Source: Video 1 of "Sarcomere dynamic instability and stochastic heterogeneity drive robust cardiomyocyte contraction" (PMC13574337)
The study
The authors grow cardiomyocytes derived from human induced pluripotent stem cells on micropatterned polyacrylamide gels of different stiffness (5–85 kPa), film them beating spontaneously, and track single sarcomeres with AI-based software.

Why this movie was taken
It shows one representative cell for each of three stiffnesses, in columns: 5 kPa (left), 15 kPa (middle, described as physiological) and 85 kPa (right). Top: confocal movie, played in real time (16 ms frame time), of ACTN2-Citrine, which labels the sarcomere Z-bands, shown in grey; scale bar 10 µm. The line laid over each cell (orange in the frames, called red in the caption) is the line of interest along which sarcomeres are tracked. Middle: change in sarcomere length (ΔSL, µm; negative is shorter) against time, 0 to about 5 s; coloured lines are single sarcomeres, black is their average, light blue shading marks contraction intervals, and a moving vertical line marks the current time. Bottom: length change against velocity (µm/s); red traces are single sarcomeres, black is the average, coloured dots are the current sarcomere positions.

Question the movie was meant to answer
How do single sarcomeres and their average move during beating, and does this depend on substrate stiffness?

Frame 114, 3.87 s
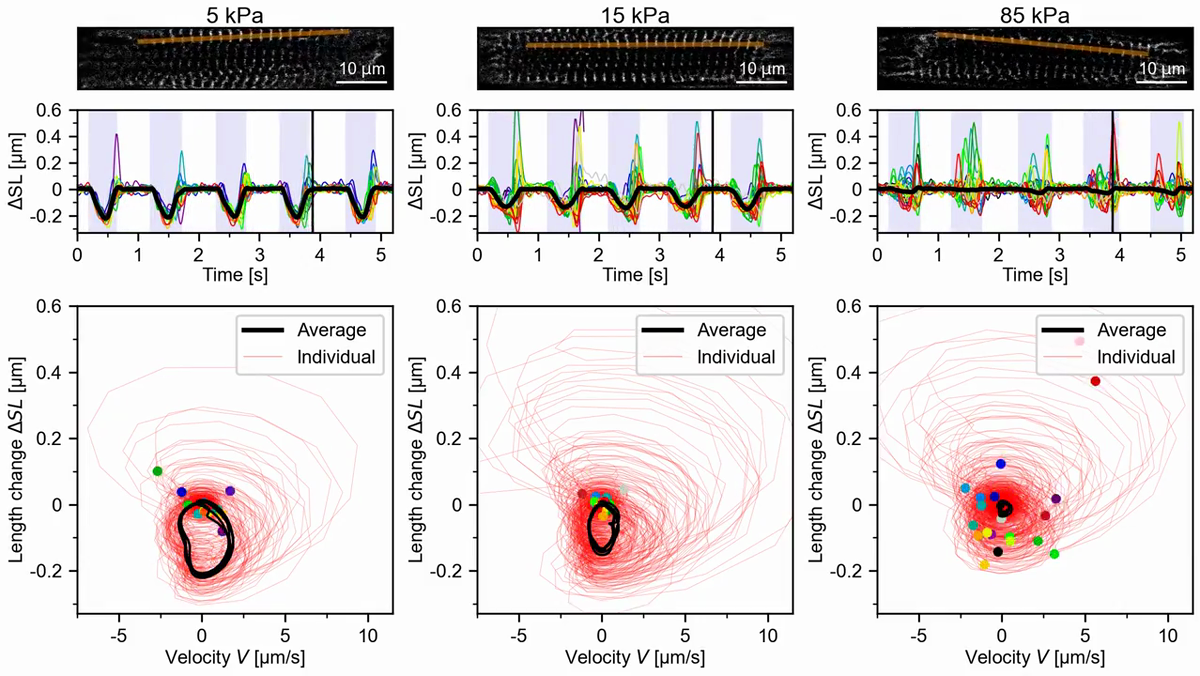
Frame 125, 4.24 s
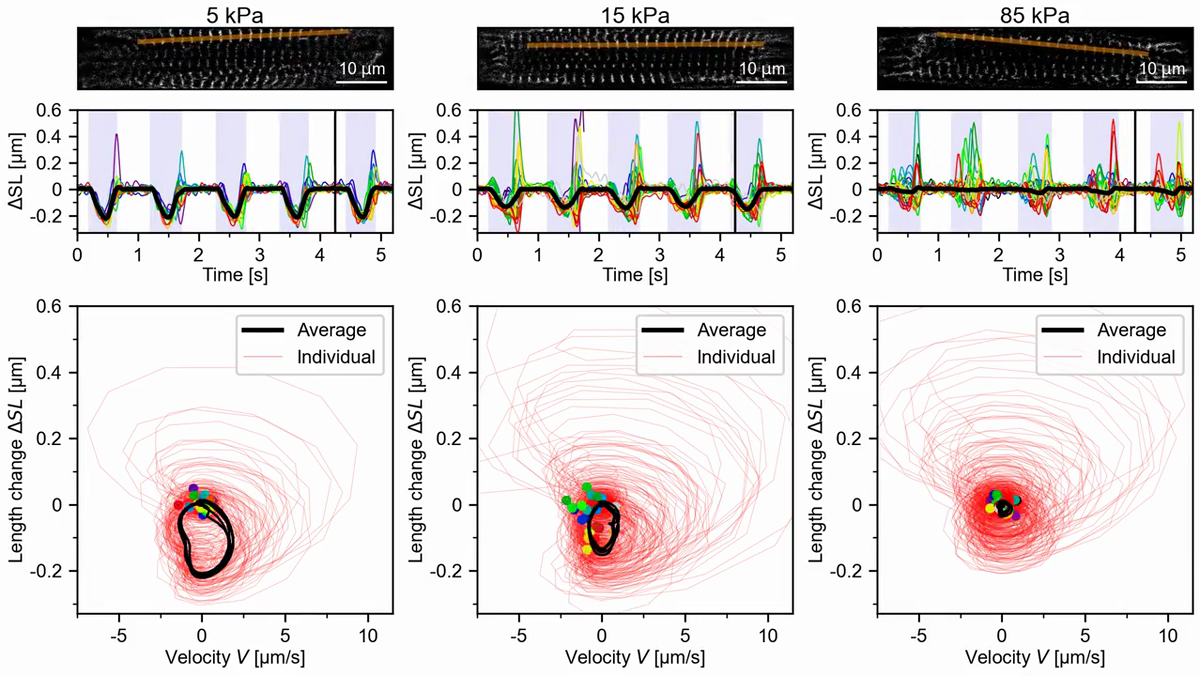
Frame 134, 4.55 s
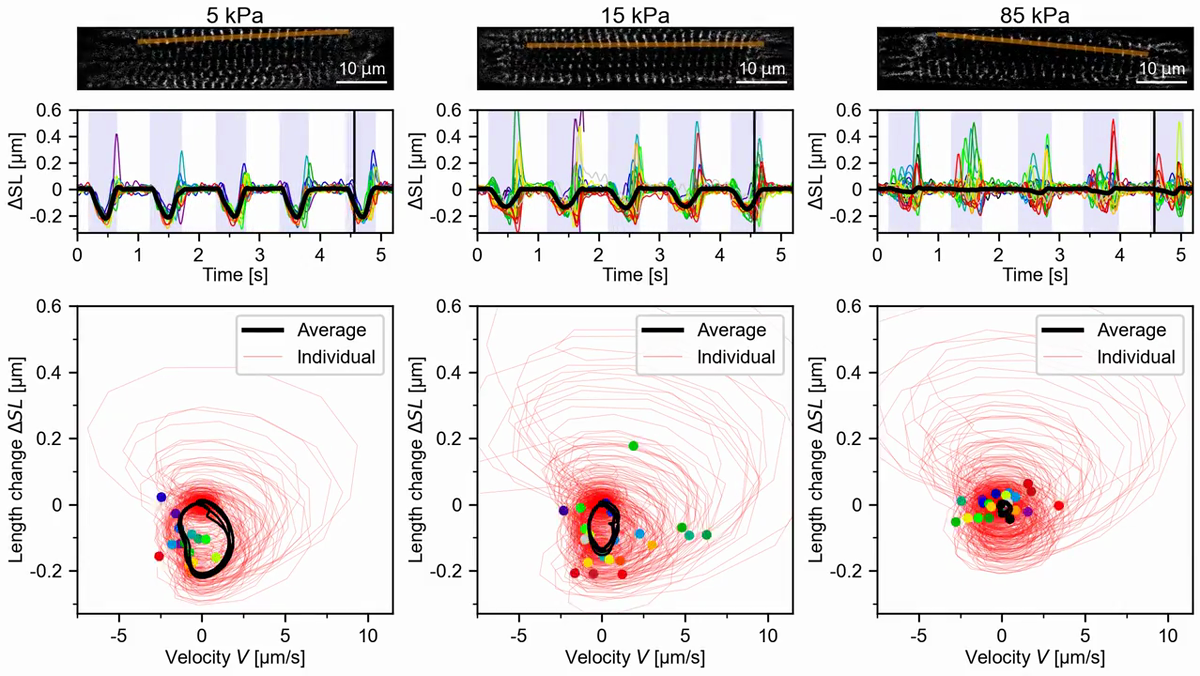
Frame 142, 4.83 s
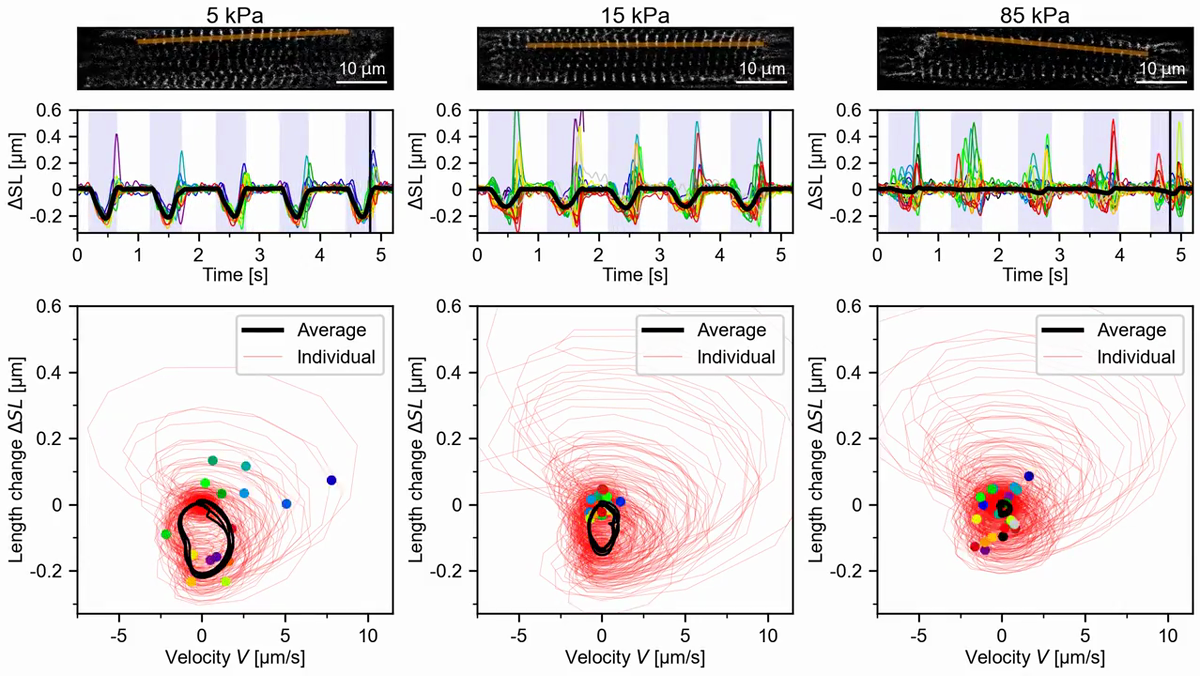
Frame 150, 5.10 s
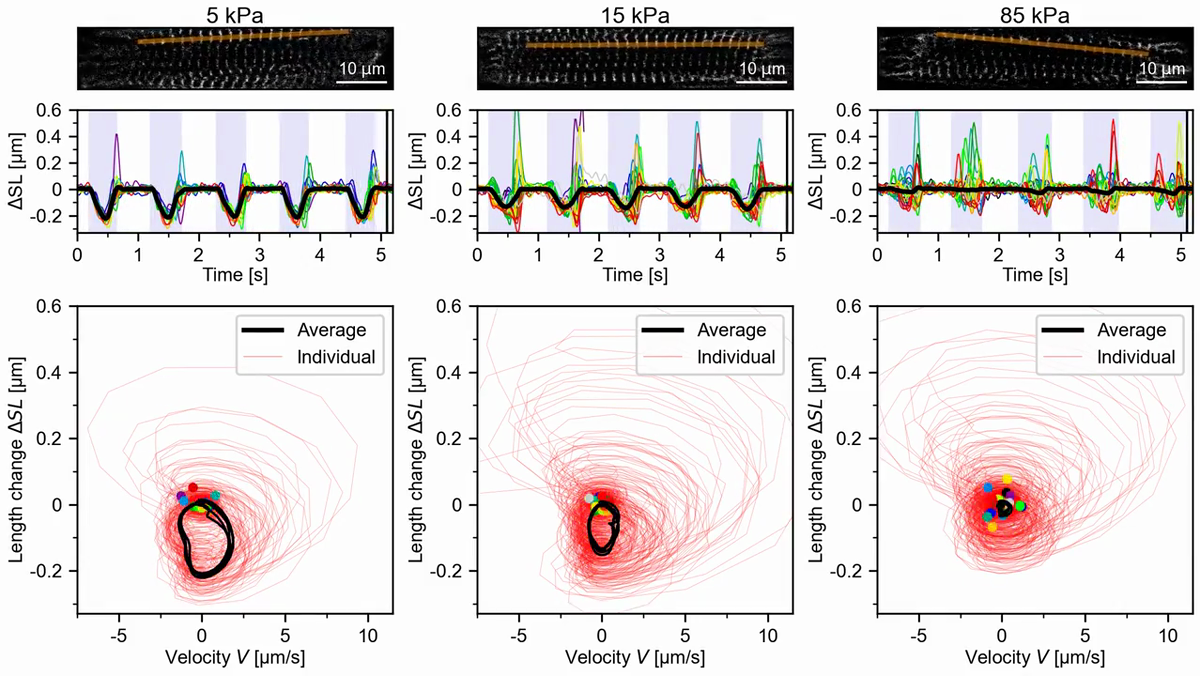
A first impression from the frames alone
Some sarcomeres seem to cycle long, short and long again within a single beat, like spontaneous oscillation. Seen: a group of nearby sarcomeres is stretched up to 0.23 µm at 4.66 s, members of the group are 0.1-0.14 µm short at 4.83 s, and some are stretched again by about 0.1 µm or more at 4.93 s, an interval near 0.3 s between stretches. Individual identity between neighbours is not certain. Known: partly activated cardiac myofibrils can oscillate spontaneously (SPOC) at steady calcium. Inference: the near-isometric chain may briefly enter such an oscillating state during each calcium transient, so force would persist as internal oscillation rather than random failure.

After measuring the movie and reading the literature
Some stiff-gel sarcomeres stretch twice per heartbeat
In one heart-muscle cell on a very stiff gel, a few contractile units (3 of 105 unit-beats) clearly stretch, shorten and stretch again about 0.3 s apart within one beat; the source paper already reports such roughly 3-per-second motion, and this short movie cannot show an internal clock.

First what this movie cannot show. It has no calcium or force record, the test for a preferred period came out negative, and my comparison between gel stiffnesses failed. SPOC, the known spontaneous oscillation of partly activated muscle, is therefore untested here.

What is seen is a real double stretch. A cardiomyocte line held on a rigid gel can hardly shorten, so its sarcomeres change length at one another's expense. Each plotted dot has its own colour, so sarcomeres can be followed. In beat 5, sarcomere 17 lengthens by 0.27 µm at 4.62 s, returns to about rest or slightly below, and lengthens by 0.20 µm at 4.96 s. Re-measured from the raw Z-bands, it again stretches twice by about 0.25 µm. The deep shortening quoted by the first reader belongs mainly to its neighbours.

It is a minority event: 3 of 105 sarcomere-beats in one cell by kymograph, 4 of 105 by dots, at 0.10 µm. Lower thresholds give more but admit noise. 'During each transient' is too wide.

Timing does not reveal a clock. The median interval is 0.31 s; two random events in the same short window give 0.33 s (KS p = 0.06, n = 30). In sarcomere 17 the second stretch falls near the end of contraction. The simplest reading, inferred, is an early yield under load, re-engagement, and a second yield as activation falls.

The paper already reports this: multiple shortening and lengthening phases within one contraction, a 3 ± 0.5 Hz peak and a relaxation-oscillator explanation. Its larger data set is why I call the oscillation idea partly supported; it does not use the term SPOC. No figure images were available, so I rely on legends. Outside the paper, heated neonatal rat cells oscillate at about 7 Hz, and their authors link SPOC to normal beats.

One lead remains. At 85 kPa adjacent sarcomeres yield closer in time than shuffled ones (0.051 vs 0.114 s, p = 0.002), and yielding runs from right to left in 3 of 5 beats but shows no order in the other 2. Taken singly, only 2 of 5 beats pass the neighbour test. The paper's model has no neighbour coupling beyond a uniform load, whereas SPOC-wave theory requires it. Uneven calcium could do the same. With one line in one cell, this is a suggestion for the full data set.

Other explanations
(a) SPOC-type auto-oscillation in the transient (about 15%). For: 0.3 s intervals agree with the paper's 3 ± 0.5 Hz peak, described as independent of beating rate; swept yielding resembles SPOC waves. Against: hardly more than two stretches per beat, no period beyond chance, no sweep in beats 1 and 4, no calcium record. It overlaps the paper's relaxation oscillator.
(b) Uneven calcium arrival or activation (about 10%). For: clusters of neighbours; right-to-left order in beats 2, 3, 5. In beat 5 the yield covers about 20 µm in 0.24 s, near 85 µm/s (my estimate), which from general knowledge is also a plausible calcium-wave speed. Against: nothing measured here excludes it.
(c) Identity swap or tracking artefact: <3% for sarcomere 17, which two independent measurements confirm. Likely for some weak doubles at the 0.04 µm threshold.
(d) Fixed weak sarcomere: does not alone give two stretches; 17 stretches early in beats 2, 4 and 5 but not 1 and 3.

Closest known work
Nearest: PMC13574337, the source (opened): same observation, frequency and an oscillator explanation. Left over: neighbour-ordered early yielding, not analysed in the text I read.
PMC7687892 (opened by passages): living neonatal rat cells at 38-42 °C oscillate at about 7 Hz over a 1.4 Hz calcium rhythm; the authors link SPOC to normal beats. Differs: species, heating, sustained cycles, rate.
PMC13542557 (opened in part): neighbour phase switching and length redistribution in the same heated cells. Differs: heating, five-sarcomere windows, not normal beats.
PMC6597731 (opened by passages): model of SPOC lengthening waves; longitudinal balance alone cannot propagate them. Differs: theory, no beating cell.
PMC7532212 (not opened, abstract start only): SPOC in membrane-free muscle.

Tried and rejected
Preferred-period test: negative, weak power. Stiffness comparison: dots and kymograph disagree and the soft-gel kymograph fails on the moving line ends, so rejected. Neighbour timing at 15 kPa also gave p = 0.002 and at 5 kPa p = 0.09, but on that same unreliable tracking, so not used. Three dot trackers each had faults: shared hues, lost reds, and a missed beat-4 stretch of sarcomere 17 that the kymograph recovers. Indices 1-6, 12 and 18-19 are less certain. One analysis returned nothing and was rewritten. Decoded frames are about 34 ms apart, half the recorded rate.

